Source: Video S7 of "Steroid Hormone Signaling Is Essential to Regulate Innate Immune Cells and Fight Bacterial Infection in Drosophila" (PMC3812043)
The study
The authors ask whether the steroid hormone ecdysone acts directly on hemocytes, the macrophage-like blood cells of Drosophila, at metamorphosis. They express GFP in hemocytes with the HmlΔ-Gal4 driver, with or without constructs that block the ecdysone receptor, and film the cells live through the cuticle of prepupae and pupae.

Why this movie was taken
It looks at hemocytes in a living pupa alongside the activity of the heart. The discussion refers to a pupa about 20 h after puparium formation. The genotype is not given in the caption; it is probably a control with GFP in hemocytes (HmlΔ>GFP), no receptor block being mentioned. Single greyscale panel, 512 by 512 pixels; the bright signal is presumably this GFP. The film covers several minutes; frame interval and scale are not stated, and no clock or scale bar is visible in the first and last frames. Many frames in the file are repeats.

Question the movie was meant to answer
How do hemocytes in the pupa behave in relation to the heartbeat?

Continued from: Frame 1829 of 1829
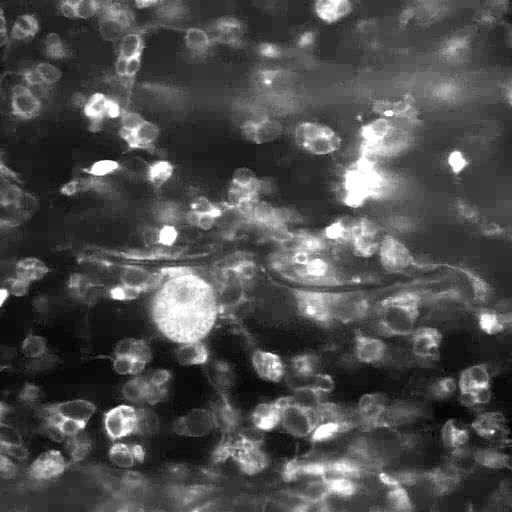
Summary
Pupal hemocytes here behave mainly as attached, slowly remodelling phagocytes. Many carry dark vacuoles, probably engulfed larval debris, though no cargo is labelled. Most moved only short distances while changing shape and contacts one by one. Neighbours met near frame 1005, a process bridged two cells in the upper left group around 1201, and a bright pair stretched apart by 1449 and separated before 1705. One small hemocyte travelled farther: it left a dim round cell, which stayed behind, and reached the large cell's lower edge by 1705, about two of its own diameters from its place at 641 and probably three from frame 1. Actin-driven motility and adhesion turnover probably explain these changes, though depth shifts contribute.

A separate, faster movement came in bouts. The large round cell was pulled against the dark strand while nearby tissue dimmed, then released. Groups of strokes occurred near frames 101–117, 381–445, 613–661, 997–1037, 1197–1229, 1445–1477 and 1741–1801, with a faint one near 821–833. It is probably the heartbeat, although the heart wall was never identified. Strokes tilted, deformed or defocused nearby hemocytes, but none was seen swept away.

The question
The movie answers partly. A full stroke moves the large cell by about a seventh of its width. Hemocytes at the strand shift about a quarter as far, and some below the large cell are tugged similarly; most phagocytes farther off hardly move sideways. Frames 429, 1033 and 1473 show repeated strokes with cells retained, and 1789 shows the crescent hemocyte staying behind as the large cell lifts. Remodelling continued in the long rests before frames 353, 613, 993, 1445 and 1741. The crescent hemocyte advanced in rests as well as across bouts, so a small contribution from the beat is not excluded. Adhesion apparently resists pumping, and motility looks largely independent of each beat. In the quiet spells no cell appeared and vanished as a drifting blood cell would, but hemolymph flow was not visible, fast cells during bouts could be missed, and a rhythmic muscle remains possible. Nothing here tests ecdysone.

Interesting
1. Strokes come in bouts roughly 200–300 frames apart, separated by rest. Several bouts open with a slow pull and continue with quicker strokes; after each strong bout the large cell sits slightly closer to the strand and slides back during the rest. This could be intermittent pumping with residual tone that fades. Contraction and release are about equally fast, so the strokes give no evidence of slow elastic recoil. Confidence is high for the bouts and low for their cause, because single beats may be faster than the sampling. Pauses occur in hearts of newly formed pupae [PMC4989149]. Continuous high-speed imaging with a heart-muscle reporter would separate heart from body-wall muscle.

2. Vacuolated hemocytes form thin links that later thin or vanish (frames 1201, 1449, 1705). These could be exploratory contacts, repulsion after contact, or remnants of adhesion. Confidence is moderate that contacts change, and low about their function. Volumetric imaging with membrane and actin markers would exclude depth effects; disrupting Rac or integrins in hemocytes would test the mechanism.

3. The large bright cell follows every strong stroke and returns to the same site, despite a driver intended for hemocytes. It may be a pericardial nephrocyte attached to the heart. An autofluorescent fat body cell is less likely, since these lie loose in the hemolymph of pupae at a similar age [PMC6113741]. Confidence is low to moderate. Nephrocyte and fat body markers, plus a driver-free control, would identify it.

